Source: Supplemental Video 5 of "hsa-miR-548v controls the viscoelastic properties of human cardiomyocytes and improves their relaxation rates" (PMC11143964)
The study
The authors screen a library of human microRNA mimics in cardiomyocytes derived from human induced pluripotent stem cells (hiPSC-CMs), looking for effects on relaxation, and test a selected microRNA in engineered cardiac tissues.

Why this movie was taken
The text cites Videos 3-6 together as recordings of engineered tissues, made after about 2 weeks of culture and just before microRNA transfection, to capture their motion. This one shows a single ring-shaped tissue (about 400 µm by the paper's description), made from hiPSC-CMs and fibroblasts mixed 3:1 and seeded in a mold. It is probably from one of three healthy control lines; which line is not stated, and the pre-transfection state is inferred from the text. Bright-field, 10x objective, high-speed camera; no fluorescent marker, one panel. The Methods give 10 s per recording; no clock or scale bar is visible in the frames seen, and playback speed is unknown.

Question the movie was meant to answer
Does the ring tissue move during the recording, and if so how, how much and with what timing?

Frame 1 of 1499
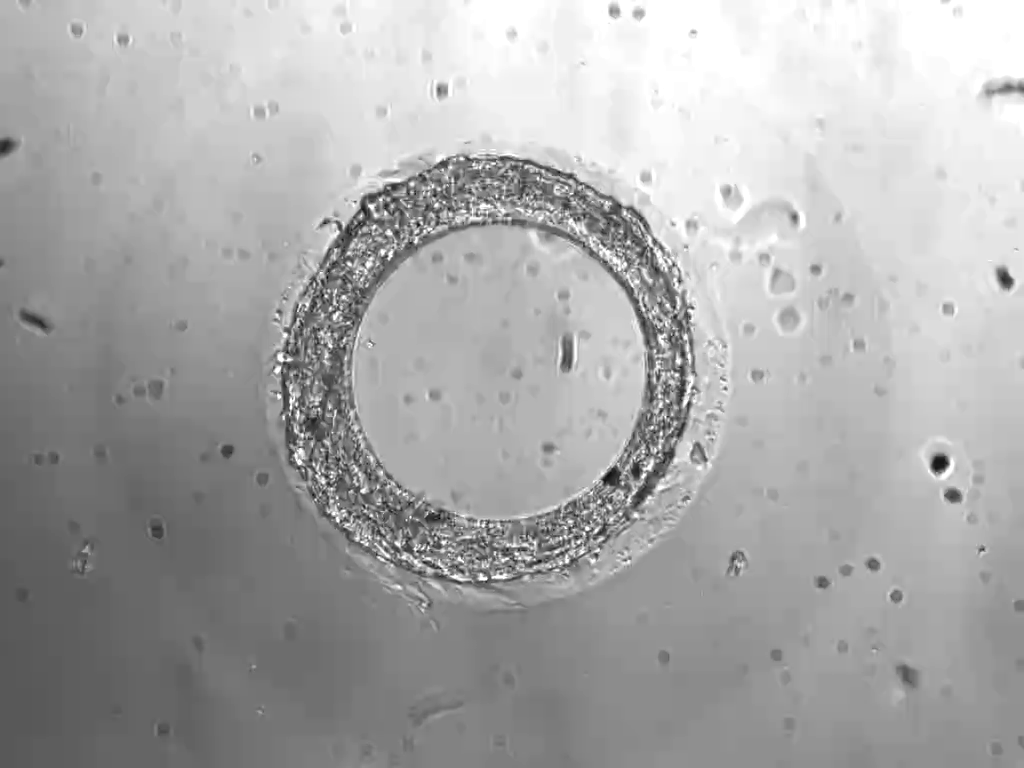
Cardiomyocytes and fibroblasts have compacted into a closed ring of heart-like muscle, a continuous, dense band of refractile cells and matrix around a clear centre. The inner border is smooth and almost perfectly circular, which suggests that the tissue is held against a round central post of the mold and pulls on it, as in other ring-tissue designs. The outer border is rougher, with a thin translucent skirt that may be loosely attached cells and matrix or part of the mold.

In such tissues, a spontaneous action potential spreads between cardiomyocytes through gap junctions. Calcium enters, triggers more release from the sarcoplasmic reticulum and lets myosin pull on actin, so the band shortens. Relaxation follows as SERCA and the sodium-calcium exchanger clear calcium and cross-bridges detach. Fibroblasts, about a quarter of the cells seeded, probably supply and tighten the matrix that carries the force.

The recording tests whether this ring beats, and how quickly it shortens and re-lengthens, probably as a baseline before microRNA is added. The ring is intact, with no break or obvious thinned neck, so tension could pass all the way round. One frame cannot show whether it is contracted or at rest.

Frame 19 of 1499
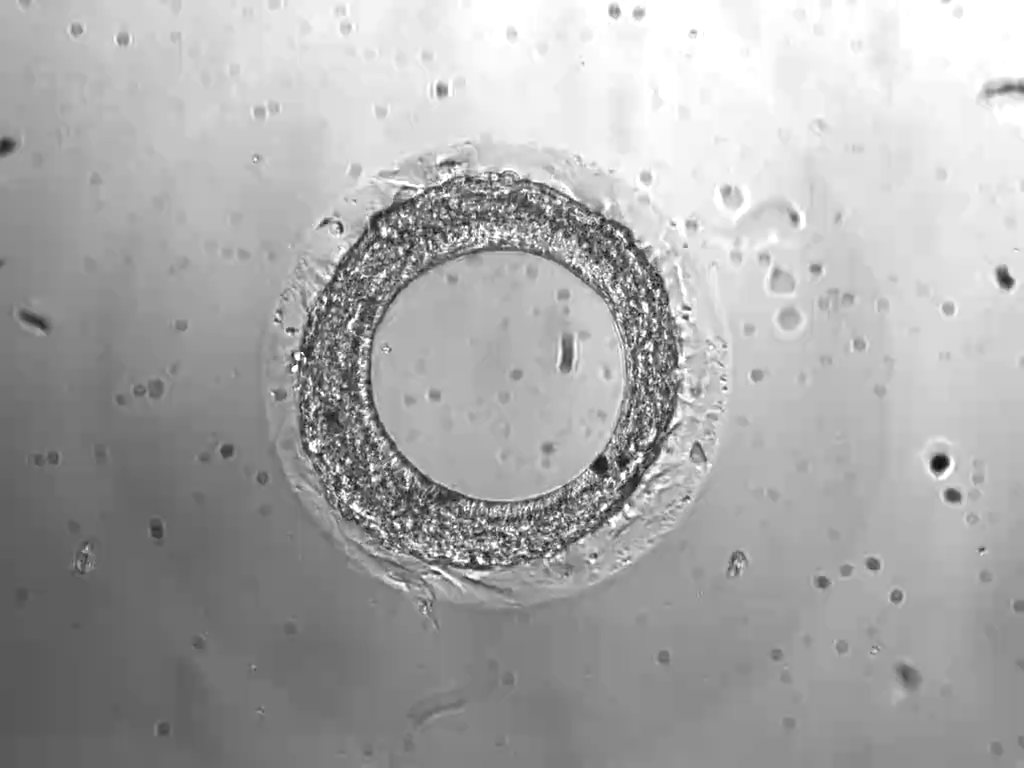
The ring contracts: its cardiomyocytes shorten together and the muscle band tightens around its centre. The opening narrows by roughly 15% in diameter while staying nearly circular, so force develops all the way round, as expected if gap junctions spread the action potential quickly. The band also thickens slightly, as muscle of near-constant volume should when it shortens.

Most shortening comes by about frame 10, then inward movement slows almost to a stop by frame 19. Probably calcium-driven cross-bridge pull is nearing balance with elastic load and early calcium removal. If 1,499 frames span 10 s, this takes about 0.12 s, plausible for a twitch.

If a post fills the opening, it must be soft: a speck just inside the border moves inward with it, suggesting a compressed elastic core that could help re-lengthen the ring. The outer skirt largely stays put as the muscle withdraws, so it is mostly non-contractile or anchored. Relaxation has not yet appeared.

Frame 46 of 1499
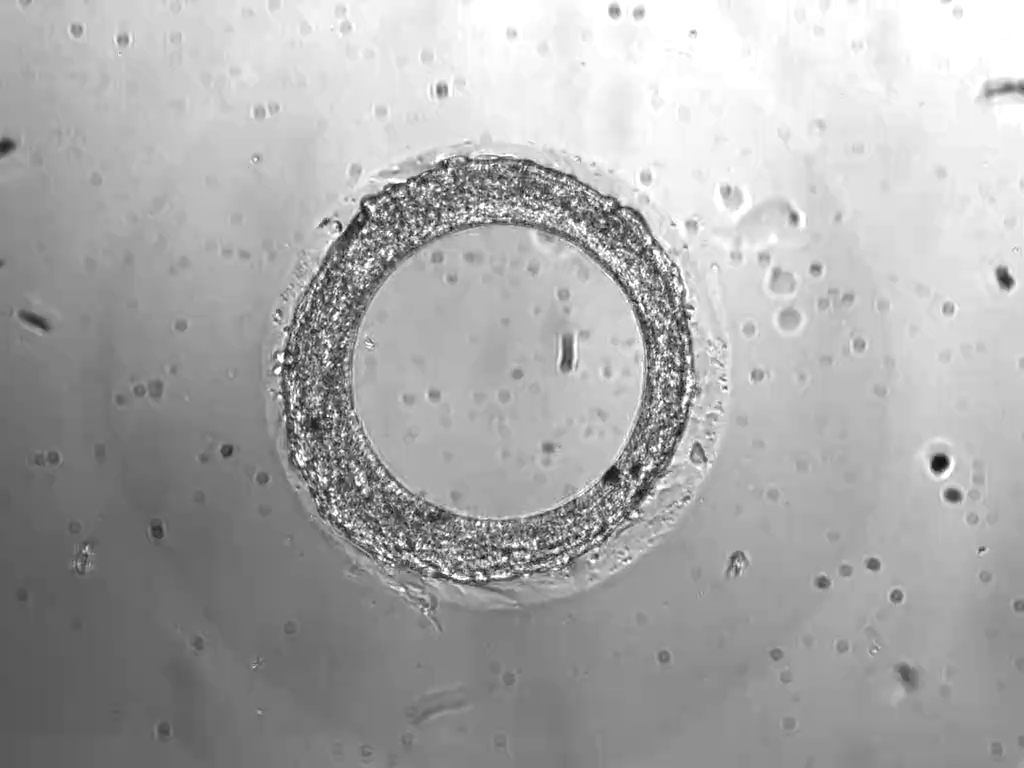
The cardiomyocytes relax, and the ring re-lengthens until its opening has regained most of the diameter lost in the twitch. It stays round and the band thins, mainly along parts of the wall, so the cells let go nearly together, as electrically coupled muscle should.

Relaxation comes in three phases: the ring holds near peak shortening until about frame 28, opens fastest to about frame 37, then slows. During the hold, calcium is probably already falling as SERCA and the sodium-calcium exchanger remove it, but enough cross-bridges stay attached to balance the elastic load. As thin filaments switch off, tension collapses and stored strain pulls the band open; the slow tail may reflect residual cross-bridges, tissue viscosity and dwindling recoil. At the assumed rate, half the opening takes about 0.1 s from frame 19.

The speck near the inner border moves back outward with it, supporting a soft, elastic core, though it could simply be tethered to the tissue.

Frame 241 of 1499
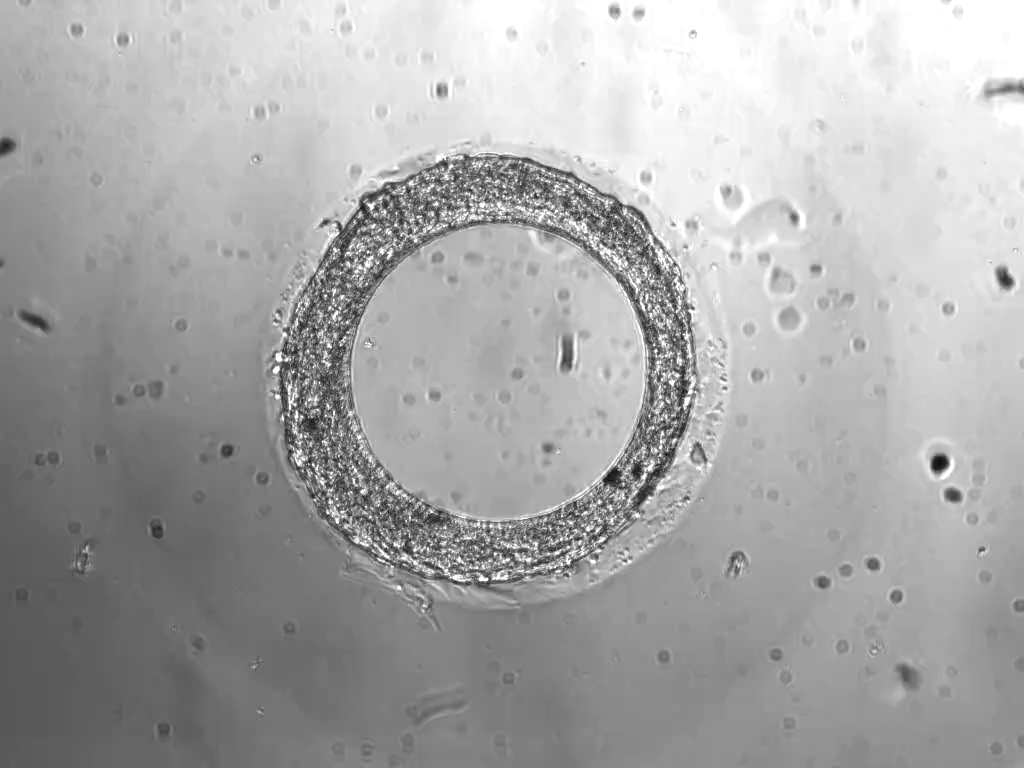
The ring finishes relaxing and then rests in diastole. The last 1% or so of its opening diameter returns mostly by about frame 61, with at most a trace left by frame 80: a short, slow tail as the final cross-bridges probably detach and the matrix creeps back. From there to frame 241, the muscle band and its inner border hold still. Lasting shortening is therefore negligible: elastic recoil and the ring's passive tension appear to settle at a stable resting length.

No second twitch shows. One as long as the first would probably have been caught, so the cycle exceeds about 240 frames, or 1.6 s at the assumed rate. That means fewer than about 40 beats per minute and argues against 1 Hz pacing, unless the timing assumption is wrong.

The quiet is mechanical only. SERCA is probably refilling the sarcoplasmic reticulum while channels recover. If the beat is spontaneous, pacemaker current and sodium-calcium exchange may be drifting some cells toward threshold, helped by the weak IK1 often reported in hiPSC-CMs (PMC4315032).

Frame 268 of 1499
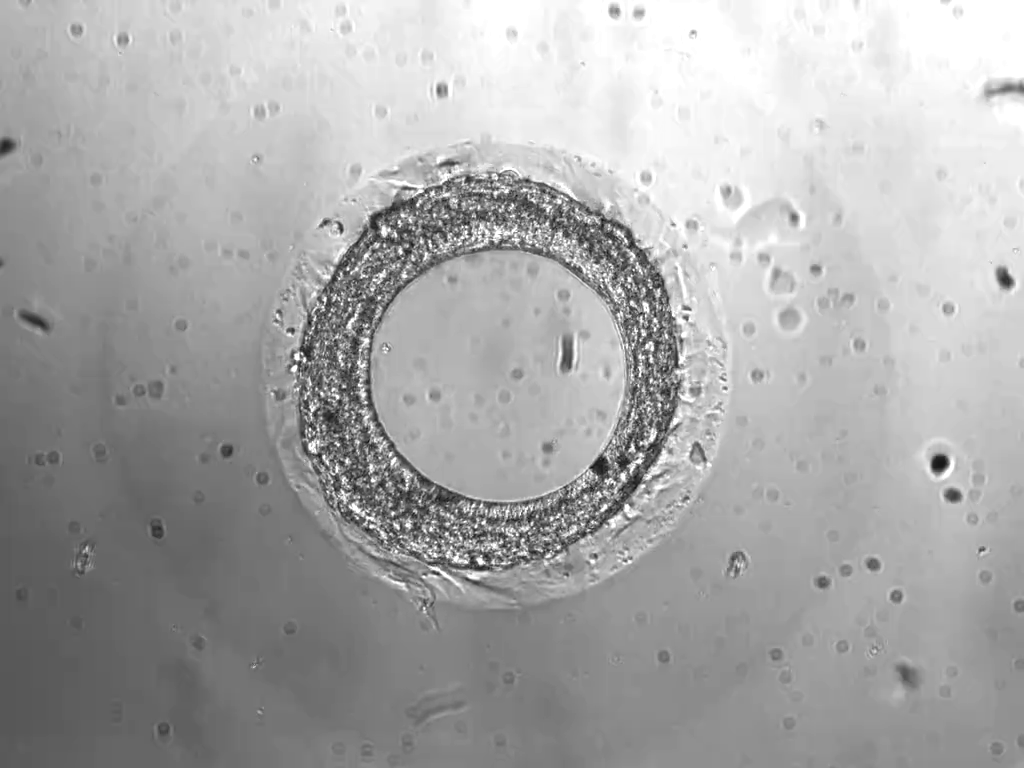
The ring starts a second beat, so it contracts rhythmically. Its cardiomyocytes stay at diastolic length through frame 250, begin shortening by about frame 253-255, and by frame 268 have narrowed the opening by about 14%, similar to the first twitch. As in that twitch, shortening is fastest early and slows sharply over the last six frames, so the cells are close to peak as cross-bridge pull probably nears balance with the elastic load.

The similar shortening suggests that the sarcoplasmic reticulum has refilled and the channels have recovered. The two onsets lie about 250 frames apart: about 1.7 s, or 35-36 beats per minute, at the assumed rate. One interval cannot separate intrinsic pacemaking from slow pacing.

The opening stays almost round and the wall thickens slightly all round, again consistent with coupled activation. The speck moves inward nearly in proportion to the border, which fits compression of a soft core. The skirt's outer edge stays fixed while strands and folds appear nearer the muscle, suggesting passive material tethered to both.

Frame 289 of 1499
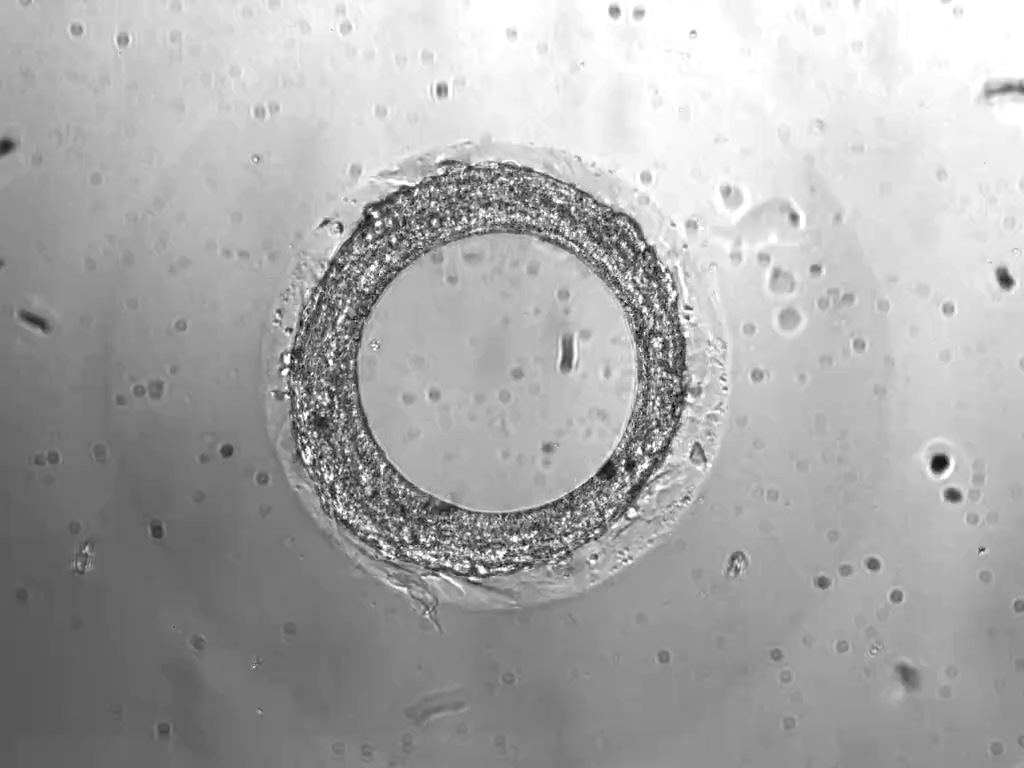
The cardiomyocytes hold this second contraction briefly and then let go. The opening narrows by only about 1% more after frame 268 and is smallest at frames 271-274, 15% below diastolic diameter. Re-lengthening is just detectable by frame 279 and quickens after 282. By 289 the ring has regained roughly 60% of the lost diameter, its wall thinning again and its opening staying round.

The release starts about 250 frames after the first beat's, matching the spacing of the onsets. So the plateau and its end are repeatable, probably set by action potential length and calcium removal. As calcium leaves troponin, cross-bridges probably detach faster than they re-form, until elastic recoil wins. Recoil and calcium decay both shape the opening speed, so motion alone cannot separate them.

The speck moves outward with the border, by about 10%, as a soft, evenly expanding core would carry it. It lies so close to the wall that a simple tether would look almost the same. The ring is not yet at diastolic length.

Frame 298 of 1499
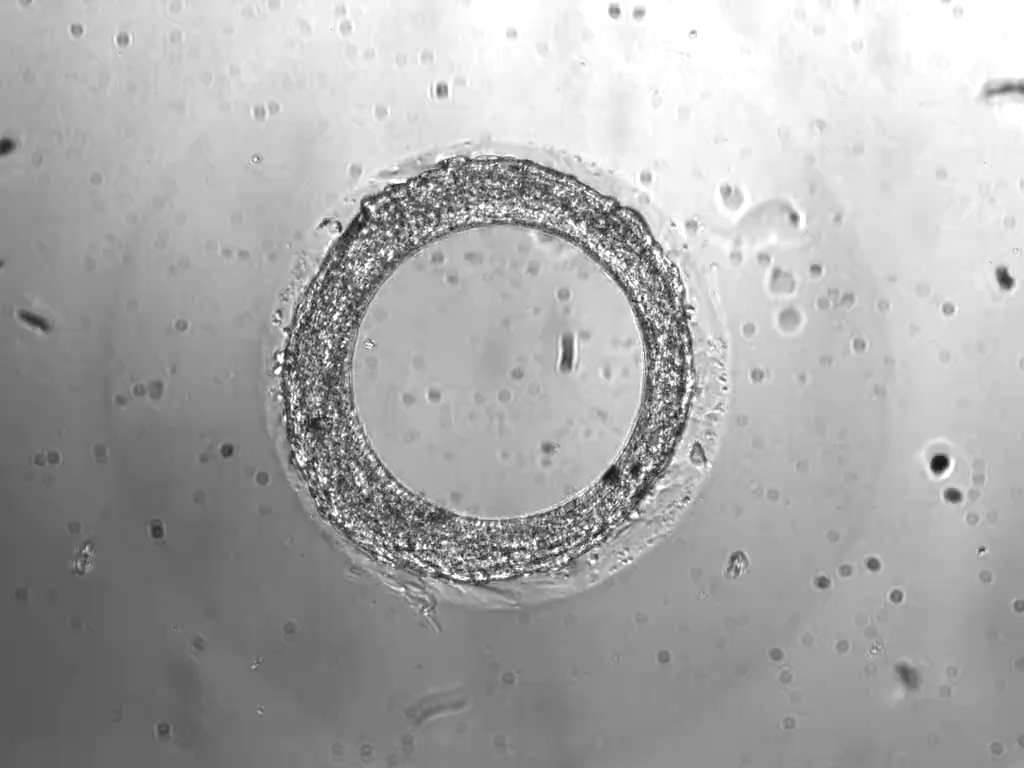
The cardiomyocytes have shed most of their active tension, and the ring passes from fast re-lengthening into its slow tail. Its opening widens by about 5-6% in diameter, so roughly 90% of the lost diameter is now regained. About half of this gain comes by frame 291, and the rate then drops steadily until frame 298.

This slowdown appears about 250 frames after the first beat's, so relaxation timing looks similar in both beats as far as these frames resolve. Few force-bearing cross-bridges probably remain. As the elastic structures near their resting strain, they have less recoil to drive lengthening against tissue viscosity. Slow removal of the last calcium could give the same tail.

The opening stays round as it grows, so no part of the wall visibly lags. The muscle's outer edge moves back toward the almost stationary skirt, and the strands between them slacken or flatten, as expected of passive material.

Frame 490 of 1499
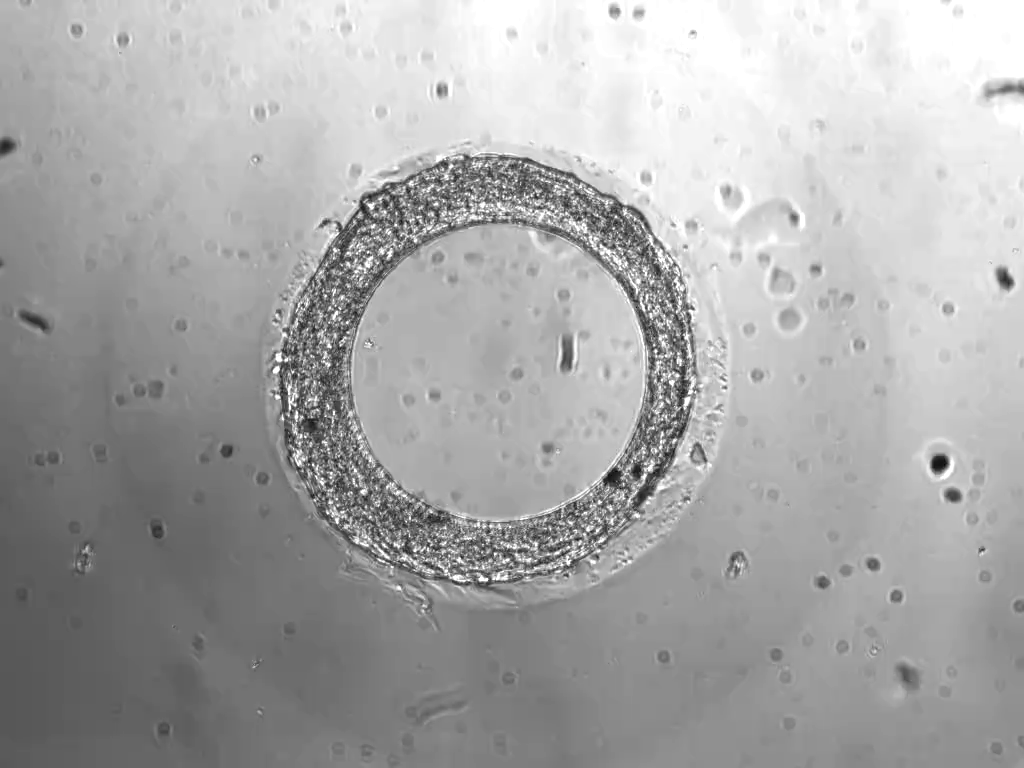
The cardiomyocytes finish relaxing from the second beat, and the ring returns to diastolic rest. The last 1% or so of its opening diameter is regained nearly all by about frame 310, roughly 60 frames after the beat began, as in the first cycle. The muscle band and its inner border then hold still through frame 490, about 1.2 s at the assumed rate, so the ring again settles at a stable length with no clear residual creep.

No extra beat or small after-contraction appears, although one as long as the earlier beats should have been caught. Calcium is therefore probably staying too low to re-engage many cross-bridges, with no sign of the spontaneous release that can produce after-contractions, though a weak or local event could be missed.

The absence of a third beat by frame 490 fits the 250-frame interval. If the rhythm is regular, intrinsic or paced, the next contraction should begin at about frame 500-505.

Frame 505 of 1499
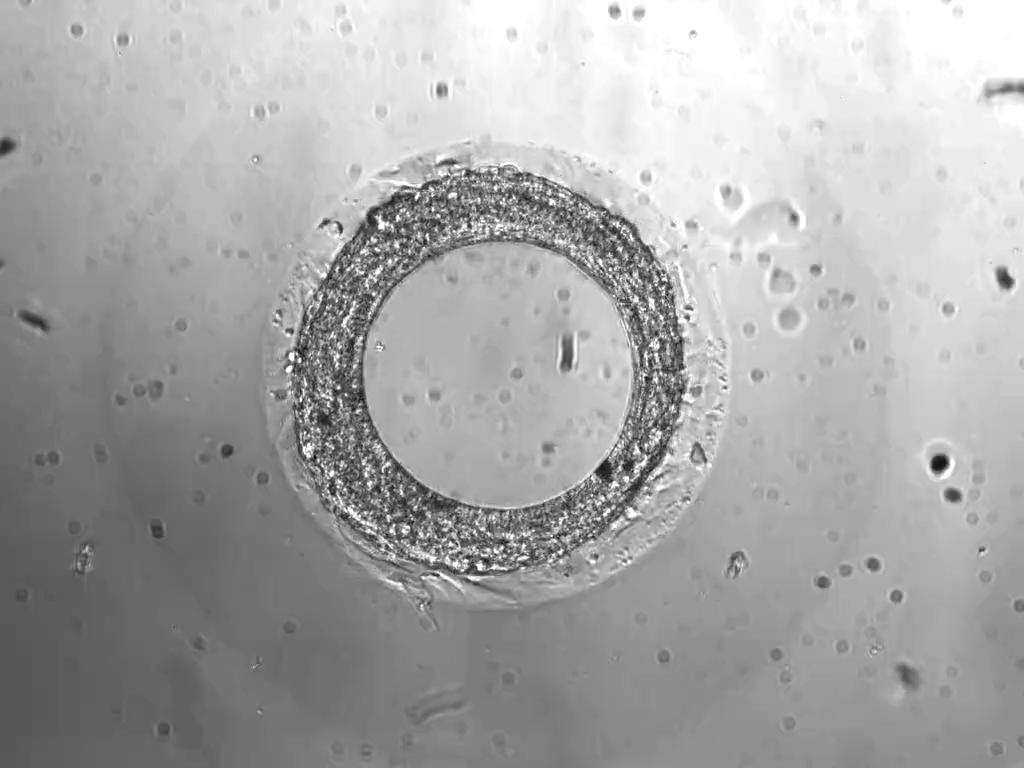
The cardiomyocytes fire a third time, and the ring is now in the fast rising phase of contraction. Its opening is only about 2% narrower at frame 500, then 6% by 503 and 9-10% by 505, so after a slow start shortening has reached roughly two-thirds of the earlier peak. Such a slow-then-fast start fits calcium release still rising and thin filaments switching on cooperatively, with each attached cross-bridge making it easier for others to bind, while the elastic load is still small.

Onset falls just before frame 500, slightly ahead of my prediction. That puts it about 245 frames after the second, some 7 frames sooner than the first interval of about 252. The rhythm is therefore regular to within about 3%, at 1.6-1.7 s or 36 beats per minute at the assumed rate, but not exact. Intrinsic pacemaking in a coupled tissue would wander like this; one short interval cannot exclude slow pacing.

The opening stays nearly round, so no part of the wall visibly lags. The speck moves inward in proportion to the border, again as a compressible core would carry it.

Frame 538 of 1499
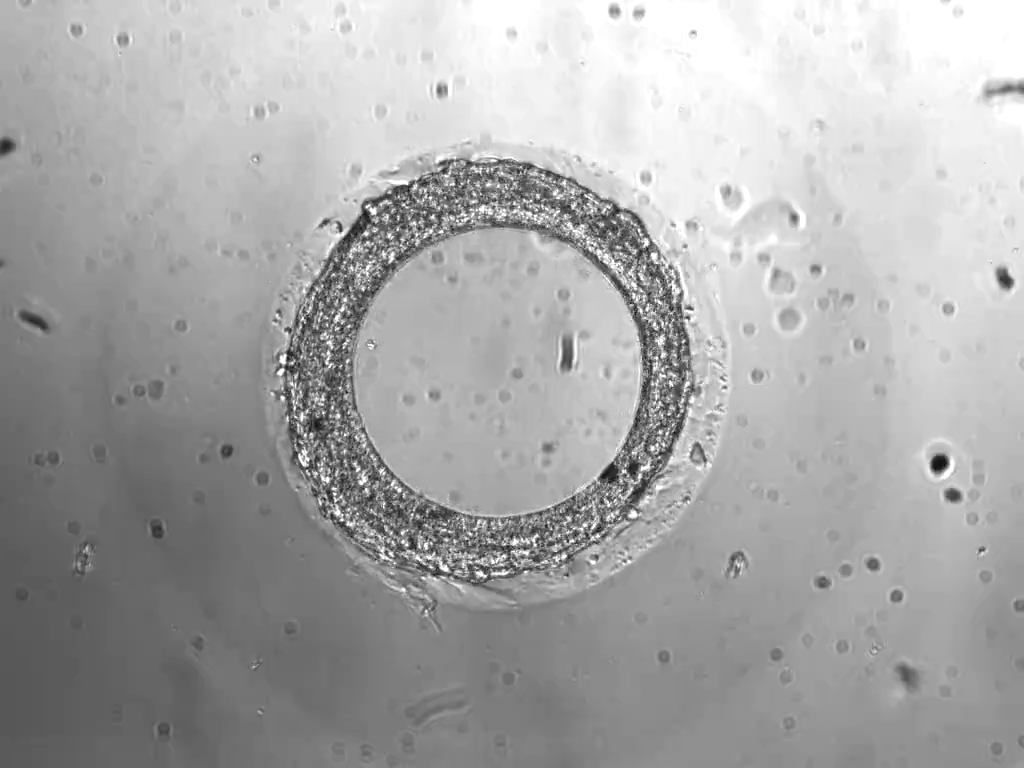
The cardiomyocytes complete the third contraction and are already far into relaxation. Fast shortening ends by about frame 511. The opening then narrows by only another 1-1.5% to its minimum near frame 517-520, roughly 15% below diastolic diameter. All three beats reach nearly the same peak, so there is no visible strong–weak alternation, the mechanical sign of calcium alternans. The sarcoplasmic reticulum therefore probably releases a similar calcium load each time, although peak shortening is only an indirect measure of it.

Re-lengthening is slight until about frame 526, then quickens: about half of the lost diameter is back by 533 and over 80% by 538. Release starts about 245 frames after the previous one, the same spacing as the onsets, so relaxation keeps a stable phase behind contraction even though the beat came early. As cross-bridges let go, probably following falling calcium, elastic recoil widens the opening evenly and thins the wall. From onset to half-relaxation takes about 35 frames, or 0.23 s at the assumed rate. The last part of re-lengthening remains.

